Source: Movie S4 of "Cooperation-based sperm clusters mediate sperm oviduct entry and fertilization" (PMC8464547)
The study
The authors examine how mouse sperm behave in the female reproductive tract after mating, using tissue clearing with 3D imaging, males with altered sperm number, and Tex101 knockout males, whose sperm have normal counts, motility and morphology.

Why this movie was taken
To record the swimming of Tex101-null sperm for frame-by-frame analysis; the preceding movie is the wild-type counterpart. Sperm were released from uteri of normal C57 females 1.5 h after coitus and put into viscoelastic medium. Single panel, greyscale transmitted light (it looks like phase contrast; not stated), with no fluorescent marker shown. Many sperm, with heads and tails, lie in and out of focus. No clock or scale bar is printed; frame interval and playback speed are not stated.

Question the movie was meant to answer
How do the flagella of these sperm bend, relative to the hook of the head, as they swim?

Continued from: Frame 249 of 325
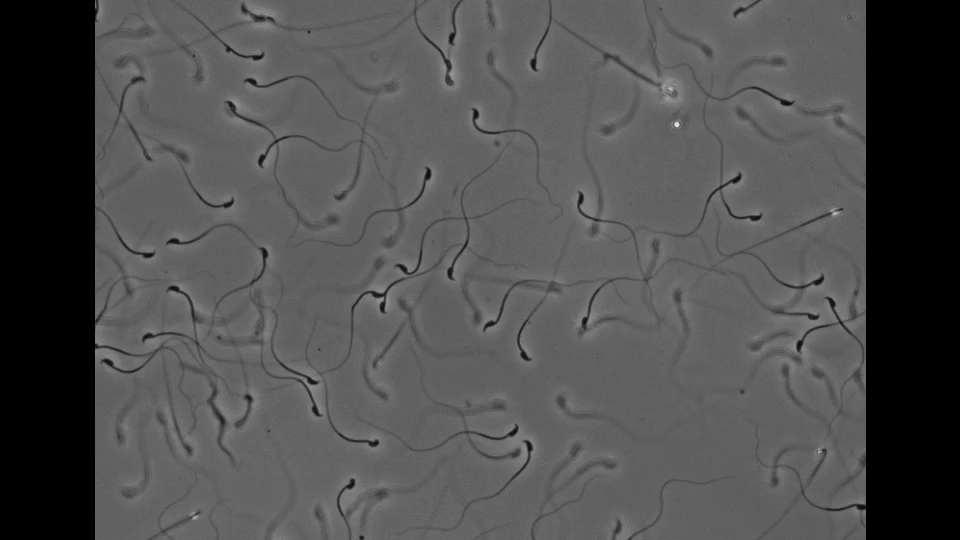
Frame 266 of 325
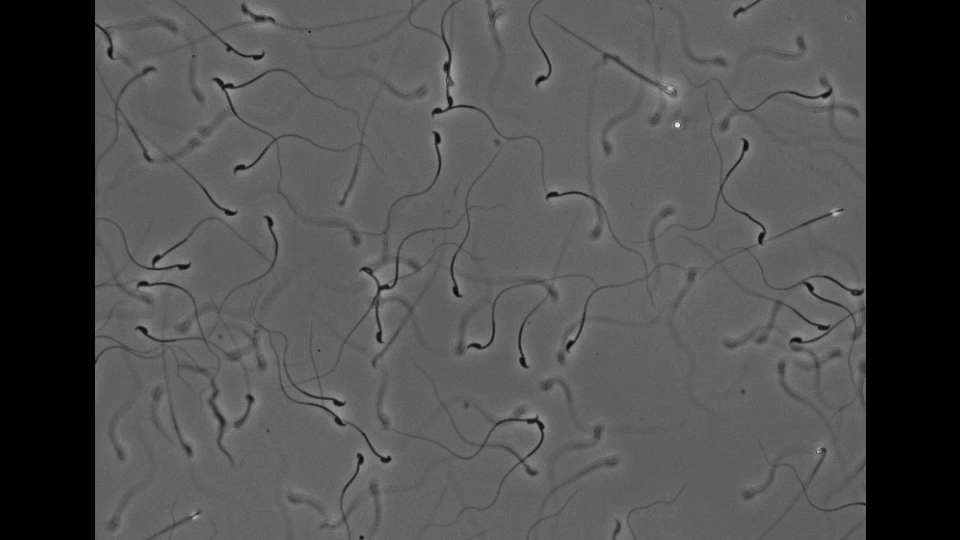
These Tex101-null axonemes keep making two-sided bends. In the upper-left trio, the lowest swimmer's front flagellum is arched pro-hook at frame 249, bent anti-hook at 252 to 257, arched again at 260 to 265 and unbending by 266, while its head advances. That gradual sequence of about 12 frames fits opposing doublet sets taking turns, and repeats the pace it has shown since frame 222. Below it, another swimmer arches at 254 to 255, straightens at 257 to 261 and arches again at 264 to 265, a similar interval, so cycles of about 10 to 12 frames are common here.

The two central heads that had just met slide past each other, one moving on each way, so they did not bind. A third head then reaches the departing cell's midpiece. In the trio, the upper two heads meet at 252 to 257, lie almost side by side as each beats separately, and overlap again by 266. They swim the same way, so this looks like two cells keeping company, though brief contact is possible.

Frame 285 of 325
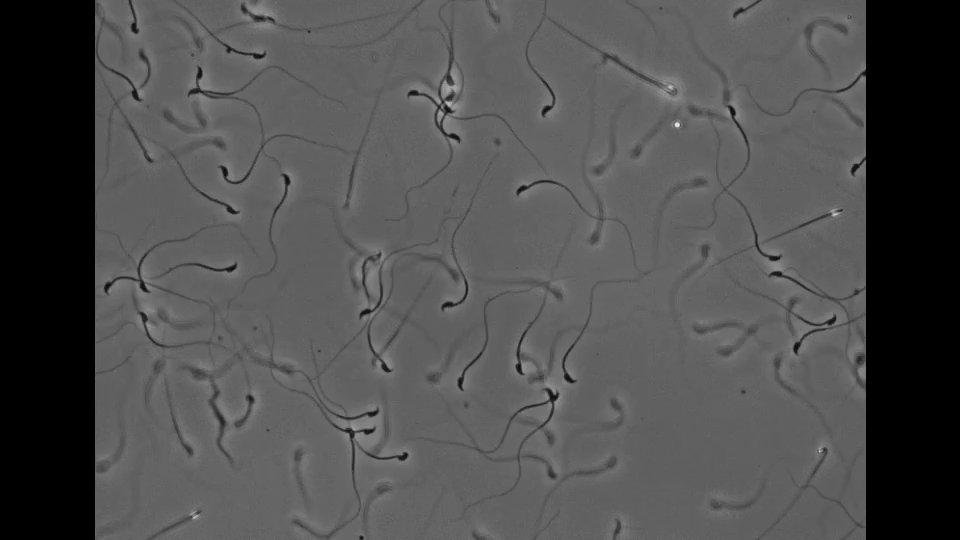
Two Tex101-null sperm at lower centre stay in close contact throughout this interval. Their heads overlap from frame 266 to 285 while both front flagella swing, and the pair moves slightly forward. Two oncoming cells would already have separated, so transient head-to-head sticking is plausible, though similar paths at different depths remain possible. They are not alone: the upper two heads of the upper-left trio, swimming the same way, also stay within about a head's length all through. Elsewhere crossing continues: in the upper-centre knot, oncoming heads slide past each other.

The beat remains two-sided in nearby cells. The leftmost of three roughly parallel swimmers curls its head anti-hook at frames 266 to 268, leans the other way by 272 and again at 280 to 281, and curls back by 284 while advancing. In the upper-left trio, the lowest swimmer's pro-hook arch at 274 to 278 gives way to a deep anti-hook bend at 284 to 285. Opposing doublet sets are therefore probably both active.

The swimmers seem to pause together between 266 and 269 only because pictures repeat there; about one frame in three of this file repeats the one before, so bends cycle over fewer distinct pictures than the frame counts suggest.

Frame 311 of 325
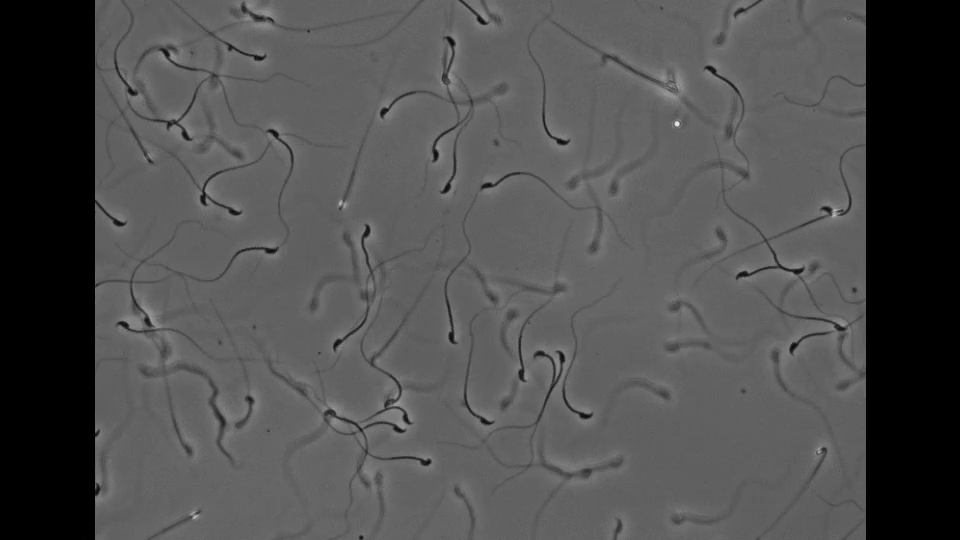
Two neighbouring Tex101-null sperm at lower centre now travel as a loose pair rather than a bonded one. Their heads overlap to frame 298, splay by 302, then lie side by side by 311, with front flagella that had come from different directions running nearly parallel. This weakens my frame 285 suggestion of head-to-head sticking; flow or elastic stress in the medium might align them, though neither is shown. The advancing pair in the left cluster also bends largely together, both heads turned pro-hook at 294 and 307 and anti-hook at 298 and 311, so both doublet sets are probably active. Their phase slips briefly near 299 to 302, when the two flagella bow in opposite directions. In other work, mouse sperm lined up along the uterine wall sometimes beat in synchrony (PMC11584178).

Balance still varies. A swimmer nearer the centre curls deeply to the same side at 285 and 302, mostly straightening or making only a weak counter-bend between, and gains ground slowly; its hook points away from these bends, so they are anti-hook.

The upper-centre knot opens, its heads leaving in different directions, again favouring crossing over adhesion.

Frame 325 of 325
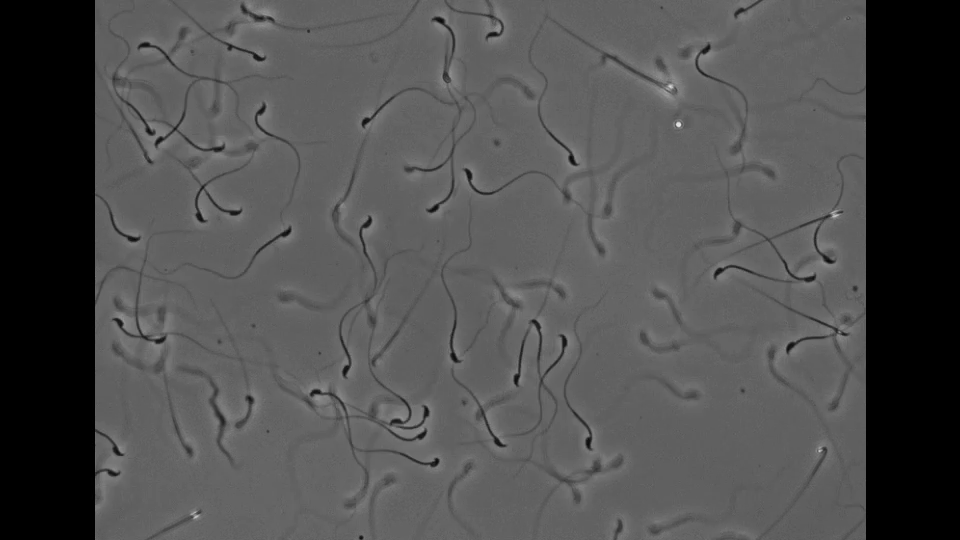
The loose pair of Tex101-null sperm splays again but has not clearly parted. Their heads lie close from frame 311 to 316, spread from 318 and are widest at 325, each with its own bend, while their flagella still cross and run alongside; they closed up after a similar spread at 302. Firm head-to-head sticking therefore looks unlikely, but shared swimming continues. In the left cluster, a third swimmer brings its head up to the advancing pair and stays alongside. The pair's heads turn anti-hook at 311 to 313, pro-hook by 316 to 318, level out or turn slightly back by 321 to 323 and turn pro-hook again at 325, while the newcomer curls separately. Shared direction or brief contact could explain the gathering.

Alternating dynein activity persists. A swimmer just above that cluster turns its head anti-hook at 313, pro-hook from 316 to 323, then back by 325, while gaining little ground, so two-sided bending does not guarantee progress.

Overall, these cells beat actively and most bend to both sides while the hook keeps the same side of the heading. Pro-hook bends are the commoner across this movie, though the tightest curls are mostly anti-hook; in the wild-type movie, scored the same way, anti-hook bends dominate.

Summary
Each mouse sperm is driven by dyneins that slide axonemal doublets. Resistance turns sliding into bends that travel tailward, and switching between opposing doublet sets reverses them. From frame 1 to 325, many Tex101-null sperm, after time in a uterus, beat actively and most of these advanced head-first. Flat-lying heads kept the hook on the same side of their heading (about 95% of readable heads), so complete rolls looked rare and bends could be scored against the hook. Single cells bent to both sides by frames 33 to 53; later clear reversals came at frames 75 to 110, 193 to 216 and 249 to 266. Balance varied: two swimmers favoured pro-hook bends, one at frames 110 to 154 and the C-shaped cell at 33 to 133, and both progressed. Some cells turned edge-on, their heads narrow and bright (frames 53 to 94). Swimmers repeatedly crossed and parted, but several pairs kept company for tens of frames. Several straight cells never moved. Most cycles I followed span about 10 to 16 frames; one frame in three repeats the one before and the frame interval is not stated, so I give no beat rates in time.

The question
The movie answers this, with limits. These flagella bend both ways relative to the hook: 69 of 81 cell stretches that could be followed bent at least 30 degrees to each side. Bends above 45 degrees near the head were pro-hook 319 times and anti-hook 188 times, although the tightest curls (above 80 degrees, as at frame 81) were mostly anti-hook, 89 to 35. In the preceding wild-type movie, scored identically, bends above 45 degrees were mostly anti-hook, 149 to 51, and the average lean was anti-hook in 22 of 30 stretches, against 16 of 81 here. So Tex101-null sperm appear to have shifted from an anti-hook-dominated beat toward a mixed, more often pro-hook one. These counts come from one movie per genotype and sample the same cells repeatedly. They leave out crossing cells, and each bend includes the head's resting angle, so the contrast is safer than either percentage.

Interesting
1. Loss of TEX101 seems to change which doublet set dominates, not whether both work. In other work, pro-hook bending is linked to calcium entry through CatSper and anti-hook bending probably to release from stores (PMC4440731), so store-dependent signalling could be weaker here; that is a guess. Moderate confidence in the shift, low in the cause. Test by hook-scored calcium imaging of both genotypes, with several males each, and by triggering store release.

2. Close swimmers keep company without firm sticking. Heads crossed and cleared at frames 36 to 49, 133 to 154 and 249 to 266, yet same-direction pairs stayed together for tens of frames (right of centre about 110 to 172, lower centre about 249 to the end), splaying and closing again; one pair bent largely in step (285 to 318). Flow or elastic stress may align them. Moderate confidence about the pairing, low about the cause. Test by three-dimensional tracking in fluids of different elasticity, with wild-type sperm at equal density.

3. Some sperm keep straight tails and the same place from frame 1 to 325, several with bright heads. They could be dead, inactive or stuck; another stationary cell swung repeatedly between pro-hook and anti-hook curves (frames 27 to 110), so being held need not mean inactivity. High confidence in their immobility, low in its cause. Test with viability dye, membrane-potential dye and non-adhesive chambers.

